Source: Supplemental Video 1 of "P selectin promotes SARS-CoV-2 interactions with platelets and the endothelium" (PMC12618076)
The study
The authors look for host genes that alter SARS-CoV-2 infection and test what one of them, the adhesion molecule P selectin (found on activated platelets and endothelium), does in cells, human platelets and mice.

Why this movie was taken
It is part of the live imaging of virus in the lung. Transgenic mice expressing human ACE2 were infected intranasally with SARS-CoV-2; four days later, anaesthetised and ventilated, they received DiD-labelled authentic virus intravenously and were filmed by spinning disk confocal intravital microscopy (×20). Blue: labelled virus. Green: anti-CD49b (platelets); fainter green is nonspecific staining of the vasculature. Left panel: control; right panel: treated with a P selectin blocking antibody. The top-left label changes from "Baseline" to "+Anti-P-Selectin"; what the control received is not stated. White circles mark virus locations at baseline. Images about every 13 s; the printed clock runs from 0 to about 10 min 56 s. No scale bar.

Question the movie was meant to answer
Does blocking P selectin affect labelled virus in the lung vasculature, and if so how and when, compared with control?

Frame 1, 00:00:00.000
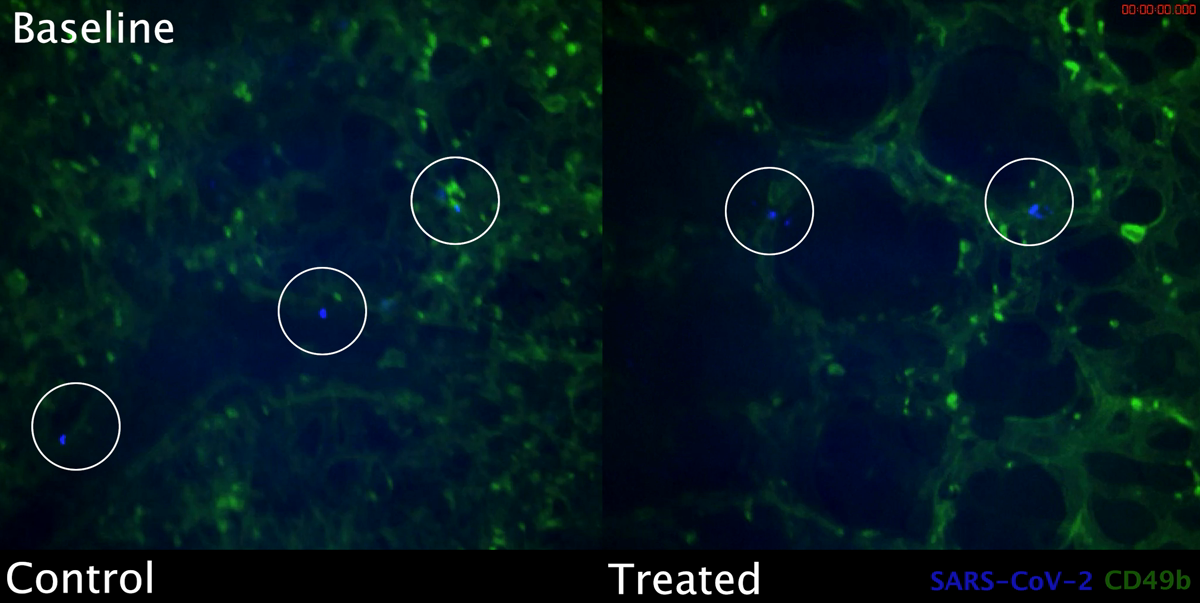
This is the gas-exchange region of a living, infected mouse lung, where blood passes through narrow capillaries wrapped around air-filled alveoli. The faintly stained vessel walls outline the alveoli as dark, rounded spaces, most clearly in the treated lung. Small, bright CD49b-positive bodies lie along this network and are probably platelets or small platelet clumps, though CD49b also marks some other cells, such as NK cells.

Activated platelets and endothelium move P selectin from internal granules to their surface, where it normally catches leukocytes through PSGL-1. Four days of infection could plausibly have activated both, but P selectin is not labelled here. The experiment asks whether P selectin also helps hold virus in these vessels: if so, blocking it should release virus that is already lodged.

At baseline, both lungs contain a few discrete virus deposits. In the control, one lies among clustered platelets, one has a platelet nearby, and one sits largely apart; in the treated lung, the brightest deposit lies in a vascular region close to, but not clearly overlapping, platelets. Such large spots are probably virus clusters or virus bound to or inside cells, rather than resolved single virions. One frame cannot show whether they are anchored or passing, or what holds them.

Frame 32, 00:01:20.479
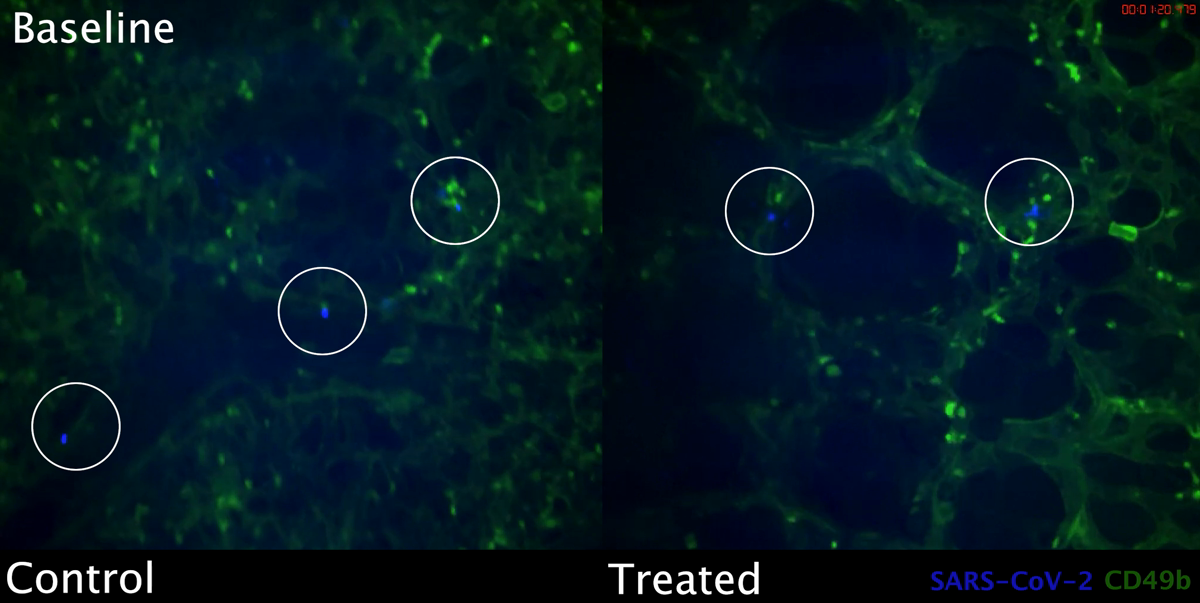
The main virus deposits are held in place in both lungs before any antibody is given. All three in the control and the two main ones in the treated lung keep their positions for 80 s, whereas blood normally crosses lung capillaries within seconds. This settles the earlier question: they are arrested, not passing. What holds them remains open: platelets, endothelium, uptake by a cell or trapping in a blocked capillary would all look alike here.

The platelets are more mobile. Around the treated lung's brightest deposit, small CD49b-positive bodies appear from about 40 s and several flank it by 1:20, one briefly overlapping the virus. They may be sticking to the virus or to activated endothelium beside it, or merely slowing in a partly obstructed vessel. A larger CD49b-outlined body nearby stays put with slight changes in shape, and is more likely a leukocyte, perhaps an NK cell, than a platelet.

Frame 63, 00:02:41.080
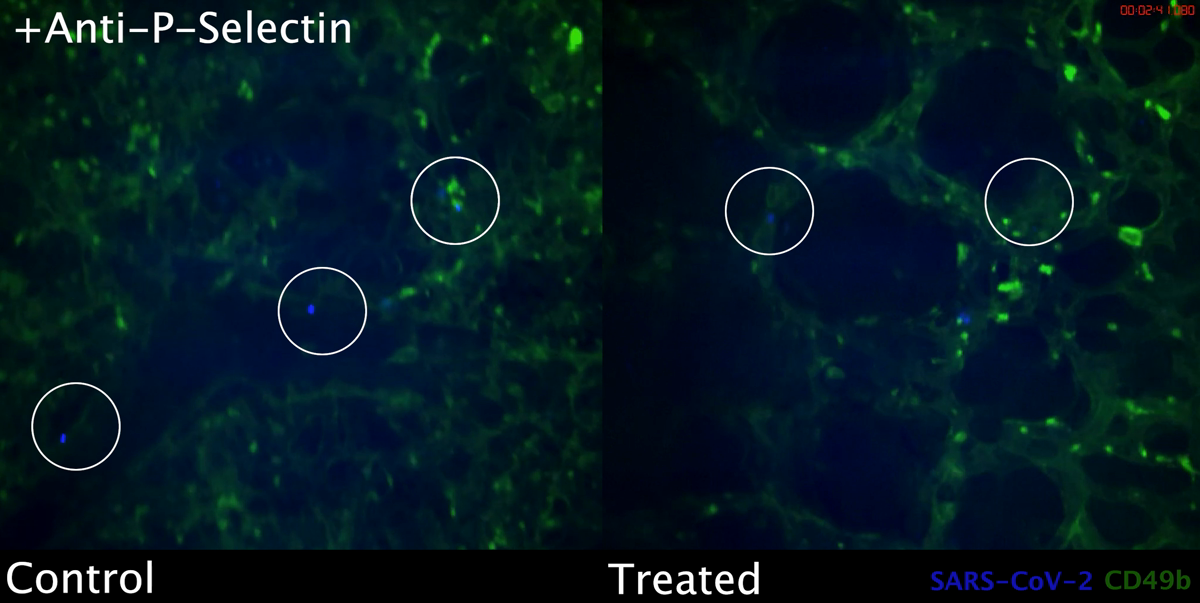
The treated lung's brightest virus deposit lets go just after the antibody label appears. It was already changing shape before, as if its pieces were loosely held or carried by a deforming cell. At 2:27 it lies as two separated groups with its virus signal undiminished; by 2:41 the site is empty. A virus spot with a little under half that signal now sits farther along the neighbouring vascular network, probably part of the same deposit caught again, though the jump between frames leaves its identity unproven.

This fits P selectin supporting the attachment, but the injection could have changed flow. The treated scene also changes far more at the label change than at any other step, while the control does not, so recording may have paused there and the time since injection is uncertain. The loss itself falls in the next, ordinary step, where vessels stay in register, so a focus shift is a poor explanation for it.

The other treated deposit keeps its place, but drops to under half its brightness at 2:27 and its small companion nearly vanishes. Other virus comes and goes too: one spot beside a platelet-like body at 2:14 is gone at 2:27, when a faint new one appears in capillaries near the field's edge.

All three control deposits persist; the central one creeps about one and a half times its own width, mostly before 2:27, so "arrested" does not mean wholly immobile.

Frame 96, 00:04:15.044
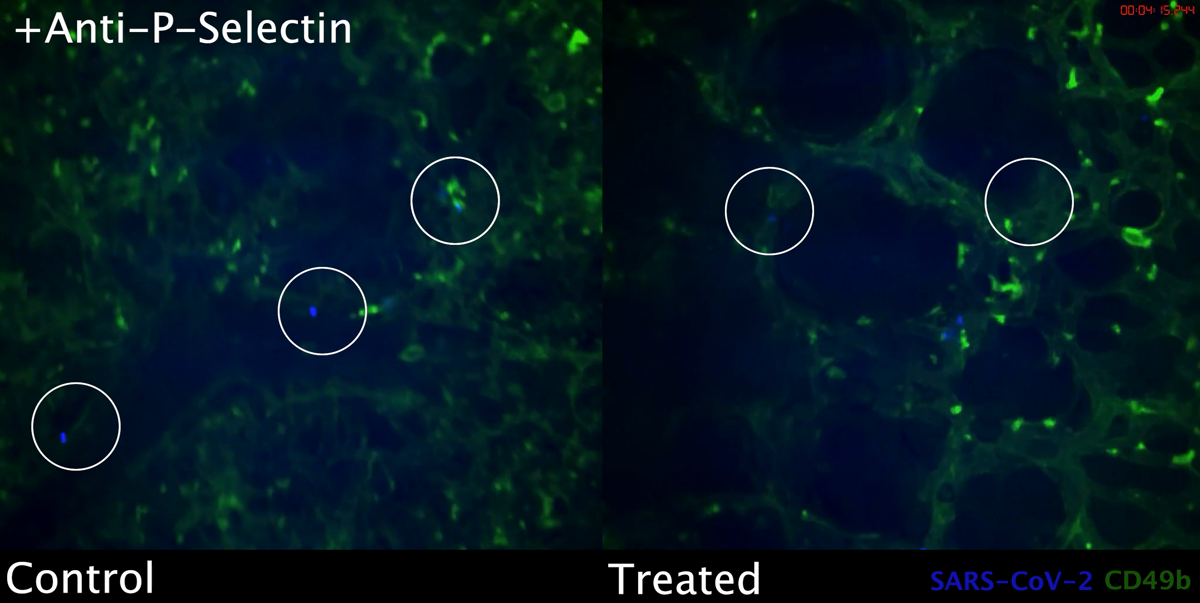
The released virus does not re-attach at its original site in the treated lung, which stays empty for the full 94 s while platelets still come and go there. This makes a momentary focus flicker an even less likely explanation for the loss.

The virus downstream has not washed away either. It stays in the same short stretch of vessel, spreads into two separate groups by about 3:21, and shifts only slightly by 4:15, with CD49b-positive bodies beside it. That is far too slow for free flow, so something still holds it despite the antibody: perhaps P selectin-independent adhesion, incomplete blockade, a narrow capillary, or an unlabelled leukocyte carrying it as it deforms. If this is the same virus, one attachment loosened without clearing the virus from the lung. A second, tiny virus spot, first seen at 2:27, also stays in the small capillaries near the field's edge, beside bright CD49b-positive bodies, jostling slightly; newly seen virus can therefore be slowed under the antibody. The second treated deposit remains, faintly.

All three control deposits hold. From about 4:00, platelet-like bodies lie beside a fainter, unmarked virus patch near the central one, so proximity to platelets is not unique to the treated lung.

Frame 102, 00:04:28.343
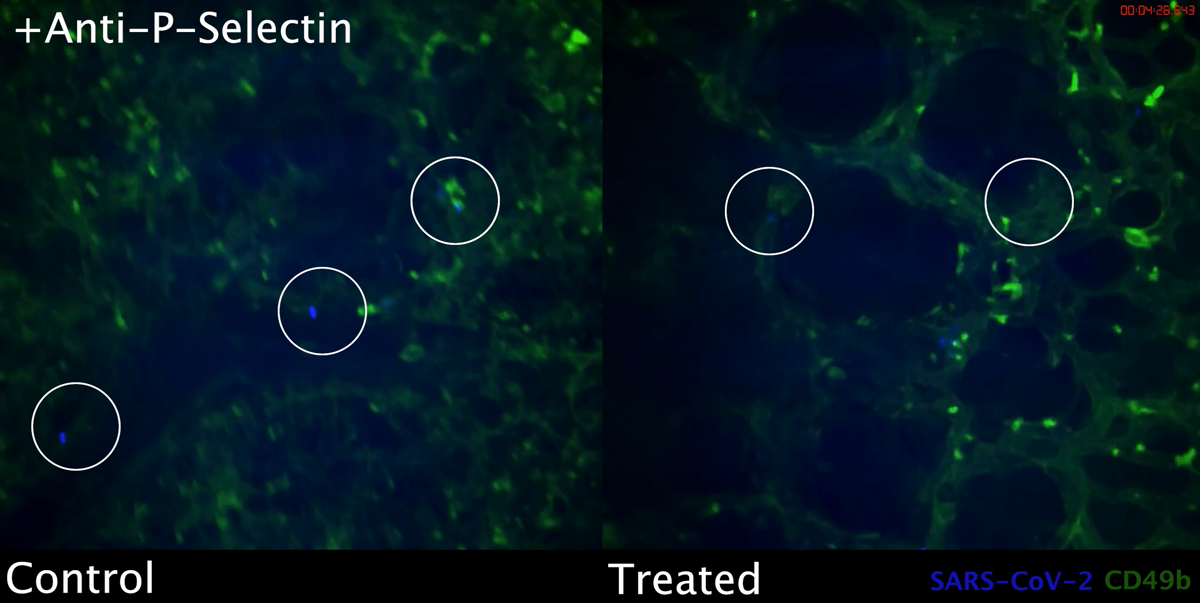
In the treated lung, the displaced virus rearranges again without leaving its stretch of vessel. Within one 13 s step its two groups draw into a tighter cluster: the group nearer the original site is no longer seen there, and one virus spot now coincides with a small CD49b-positive body that had been lying beside it. Virus may have bound to a platelet despite the antibody, since platelets carry other possible attachment molecules. Alternatively, virus and platelet may simply be packed into the same narrow vessel, or a deforming leukocyte may be carrying the virus. A single overlap at this resolution cannot show binding.

Just upstream, the larger CD49b-positive clump also changes shape, so its members are still shifting, while the original site remains free of virus.

The second treated deposit stays faintly in place, and all three control deposits hold. Any effect of the blockade therefore still looks local: one deposit has moved, and not every attachment has failed.

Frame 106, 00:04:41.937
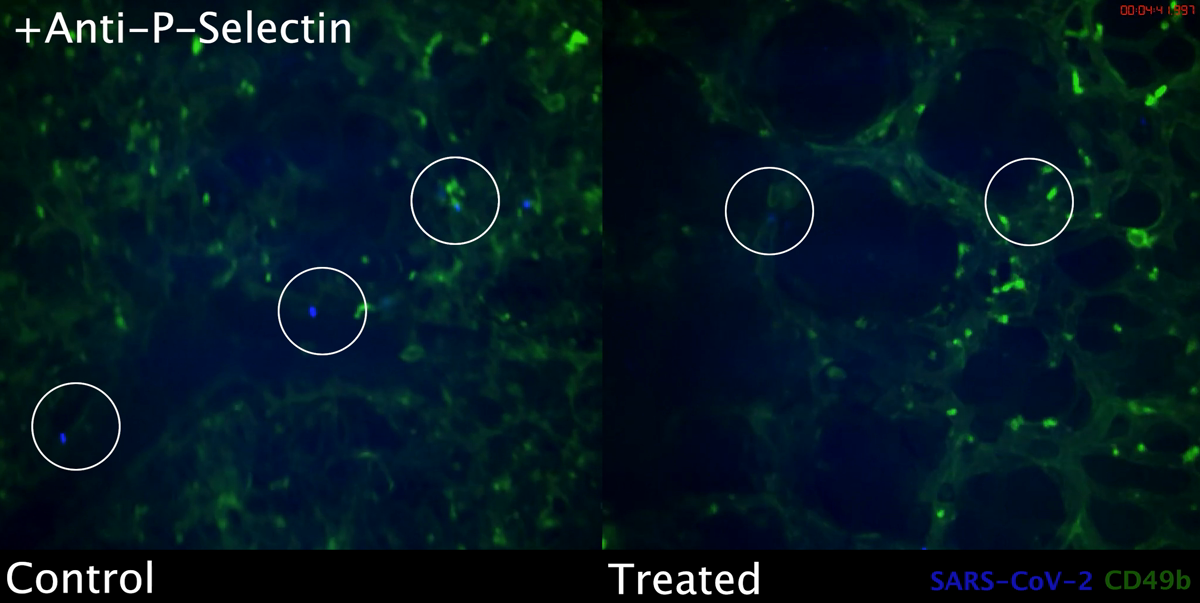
The treated lung's displaced virus now leaves its second holding place too. Within one 13 s step both virus spots vanish from that stretch of vessel, while small CD49b-positive bodies remain there and the surrounding vessels stay recognisable, so focus loss is a less likely cause. One of these bodies lies about where virus and platelet overlapped, which weakens the idea of stable virus-platelet binding, though individual platelets cannot be tracked between frames. Virus that slowed here for about two minutes and then left suggests weak, temporary retention, with blood flow or a carrier cell probably moving it on. The tiny virus spot in the capillaries near the field's edge shifts slightly but stays; it has been there since 2:27, so it is not the virus that has just left.

New platelet-like bodies reach the original site without visible virus, so platelets can still lodge or slow there. The second treated deposit remains, very faintly.

In the control, all three deposits hold and a new virus spot appears near the platelet-associated one. It is probably a late arrival from the blood, and could be lodging or only passing.

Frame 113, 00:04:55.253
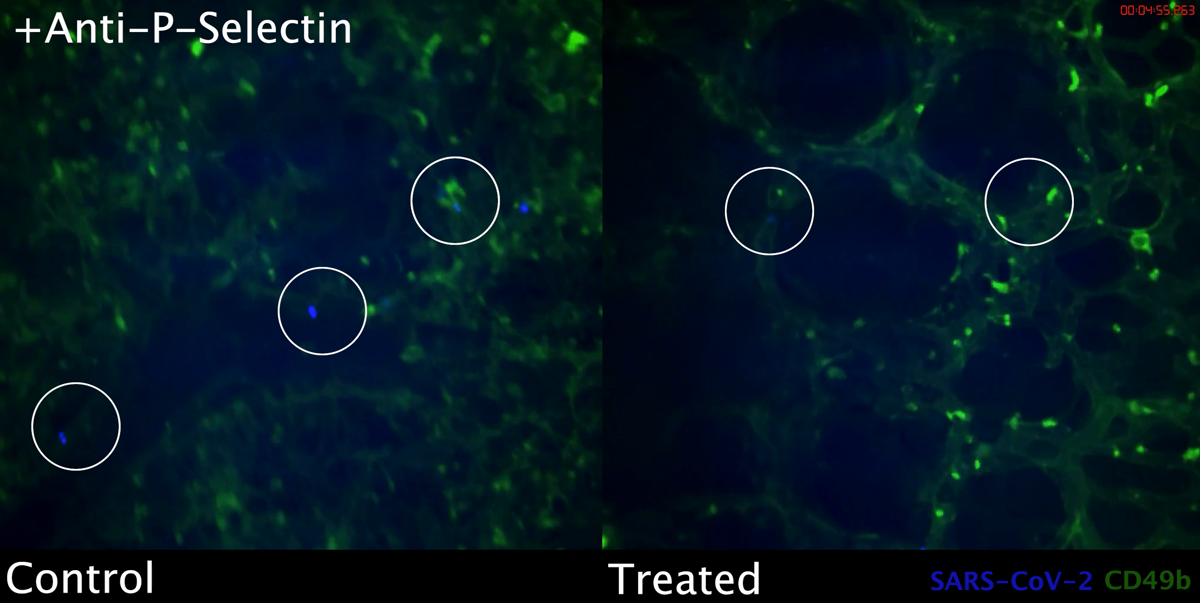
The late-arriving virus in the control lung is now being held rather than passing through. The spot that appeared near the platelet-associated deposit is still there 13 s later, having shifted only slightly, whereas freely flowing virus would have left. It has a faint CD49b signal at its margin, but that cannot show whether platelets, endothelium or a carrier cell slows it. All three original control deposits stay, while the platelet-like body beside the central one changes shape or is replaced without dislodging the virus.

In the treated lung, no virus reappears at either vacated site, so the second departure was not a one-frame dropout. The tiny virus spot in the capillaries near the field's edge has now gone as well, after more than two minutes there, so virus held under the antibody is again only briefly retained. Platelet traffic continues: the larger CD49b-positive clump becomes more compact, more small bodies appear farther along the same network, and one reaches the faint second deposit, which remains. Platelets are therefore still lodging or slowing under the antibody. Any effect on virus is probably selective rather than a general loss of platelet retention, though few deposits are in view.

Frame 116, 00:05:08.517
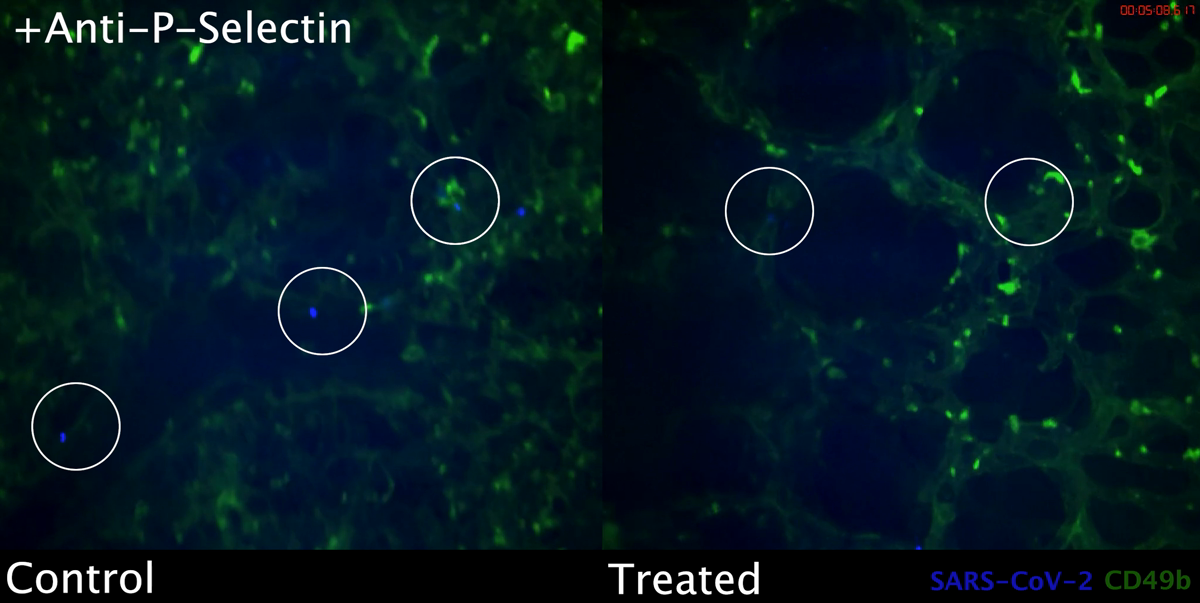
In the treated lung, CD49b-positive cells keep exchanging and deforming in the vessels while virus stays absent from both vacated sites. At the original site, the elongated body seen 13 s ago is gone, and a longer, curved one lies slightly farther along the alveolar rim. It is either the same body bending as it moves or a new arrival, and could be a string of platelets or a leukocyte squeezed into a curved capillary. Another elongated body appears in a nearby capillary, so blocking P selectin has not stopped cells from slowing or lodging here.

The body that reached the faint second deposit has left, but the virus remains. That virus therefore does not seem to depend on that particular platelet, and may be held by the vessel wall or an unlabelled cell.

In the control, all three deposits hold. The late arrival also stays, more compact and only slightly displaced, which strengthens the case for retention.

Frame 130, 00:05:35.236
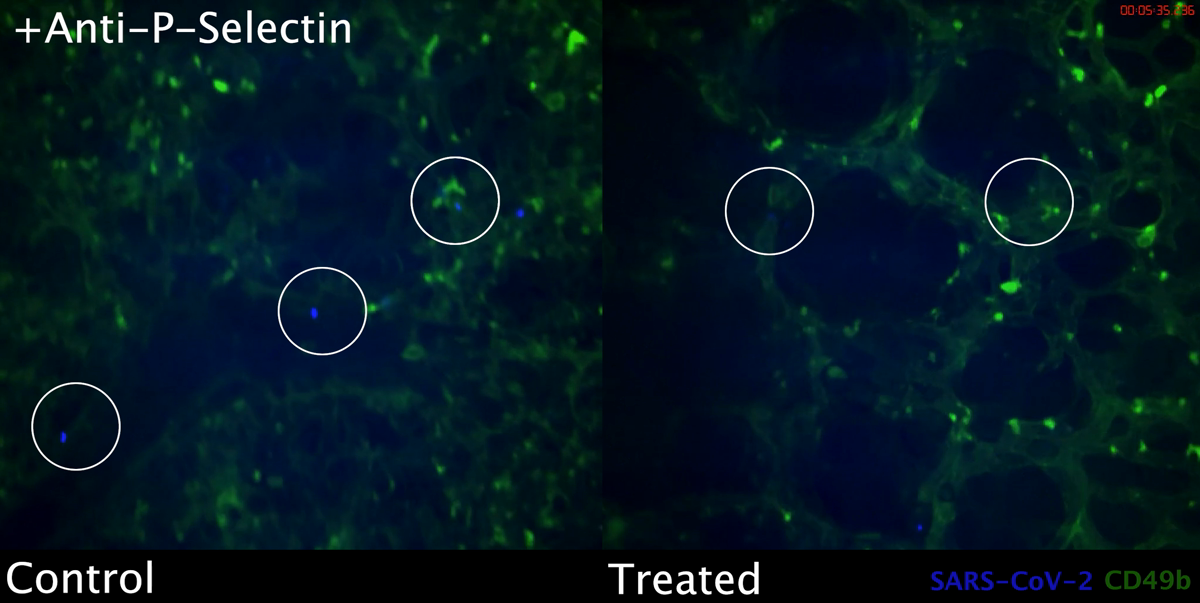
Platelet-like cells keep turning over in the treated lung's vessels, yet none of this traffic returns virus to the original site. The curved CD49b-positive body on the alveolar rim has gone by 5:21, so it was not firmly lodged; by 5:35 a few smaller bodies occupy the site, either fragments of a loosened clump or new arrivals. The larger CD49b-outlined cell nearby holds its position while its label concentrates on one side, as if a platelet had joined it or its surface had rearranged.

A new virus spot has entered the treated field. Only a faint signal at the border until 5:21, it lies slightly farther in and bright by 5:35, beside a vascular band. It is not the earlier edge spot, which lay in capillaries elsewhere and was gone by 4:55. If the faint signal is the same virus, it is creeping rather than flowing, so virus can still be slowed under the antibody. The faint second deposit is now at its dimmest so far, and fading, focus or partial loss could explain that.

All three control deposits and the late arrival remain; their brief stretching at 5:21 is shared, so probably tissue motion.

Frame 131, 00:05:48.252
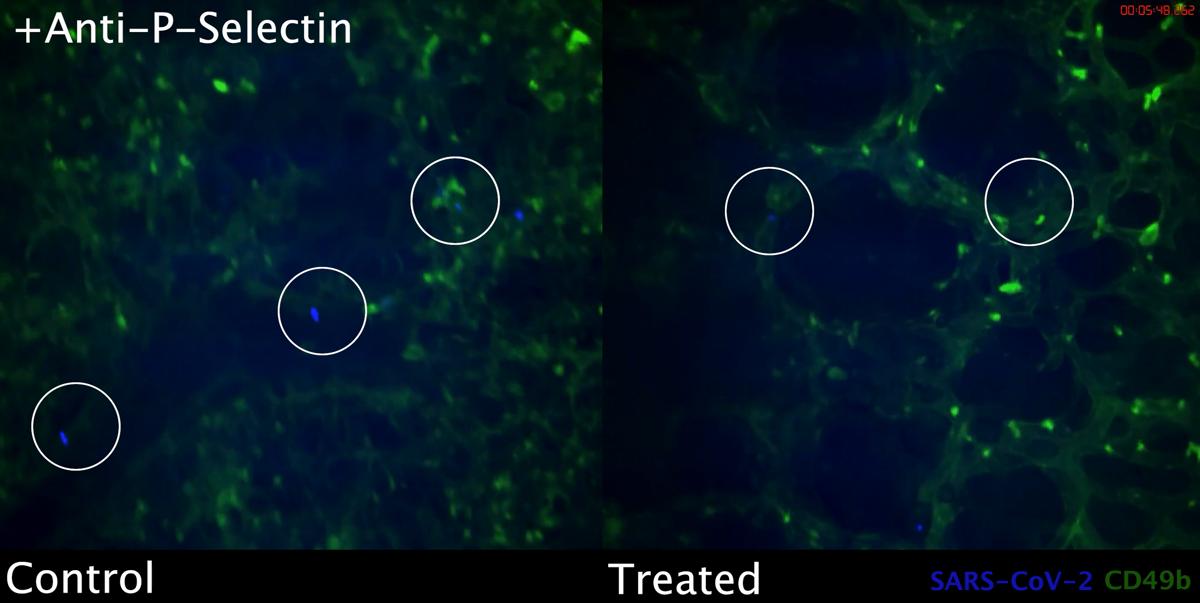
The second deposit in the treated lung is still attached: a small virus spot is visible again in the same place, beside a faintly CD49b-stained structure. Its near disappearance at 5:35 was therefore probably a focus or detection change, not partial loss, although a new virus arriving at exactly this spot cannot be excluded. More than three minutes under the antibody have not freed it, so its retention may not need P selectin. The tiny virus spot at the field's edge also holds its position over this step, so it is now paused rather than steadily creeping.

Platelet-like bodies keep turning over. Several newly appear along the vascular band leading away from the original site, and at that site the small paired bodies give way to one compact body, either merged or replaced, with no virus returning. The large clump and the CD49b-outlined cell remain lodged.

All three control deposits and the late arrival hold; the slight stretching of two deposits is shared, so it is probably motion.

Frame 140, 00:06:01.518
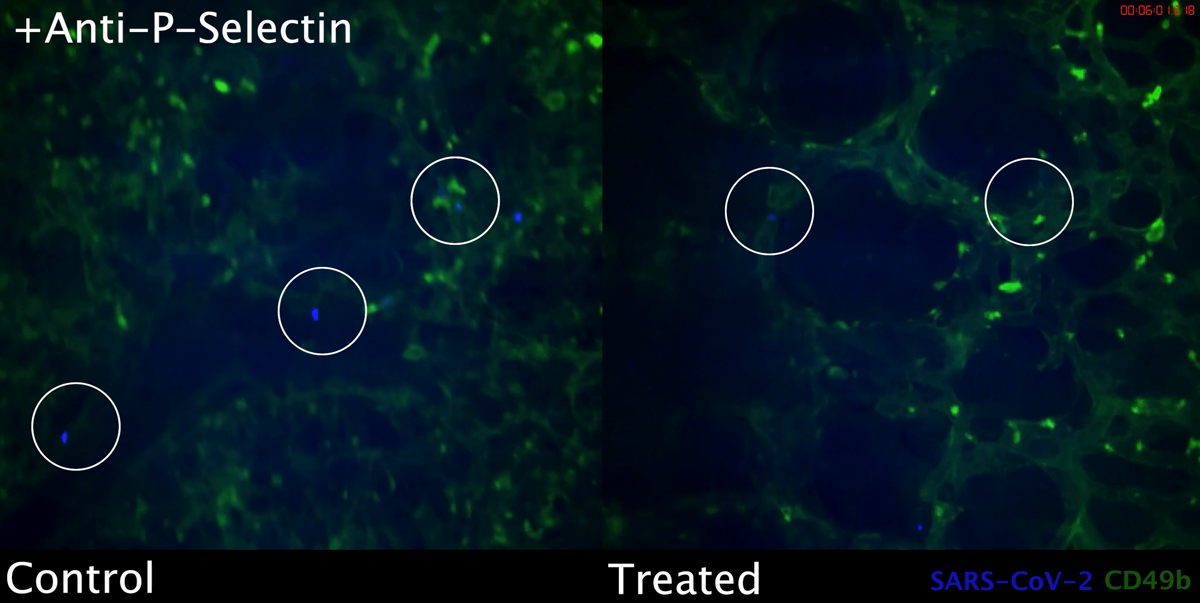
Platelet-like cells are being held only briefly in the treated lung's vessels, while the virus that remains stays put. Most of the bright CD49b-positive bodies that had just appeared along the vascular band leading away from the original site are gone 13 s later, so they had only slowed or loosely attached there. Others appear in the alveolar walls beyond the original site, below the CD49b-outlined cell. These may be new arrivals or the same bodies moved on, so retention is redistributed rather than lost. The large clump barely changes and is clearly more firmly lodged or wedged.

No virus returns to either vacated site. The faint second deposit and the tiny spot at the field's edge both hold, so some virus outlasts the passing cells under the antibody, consistent with attachment to the vessel wall, uptake, or trapping that does not need P selectin.

All three control deposits and the late arrival remain in place. Two deposits lose their slight stretching together, supporting tissue motion as its cause.

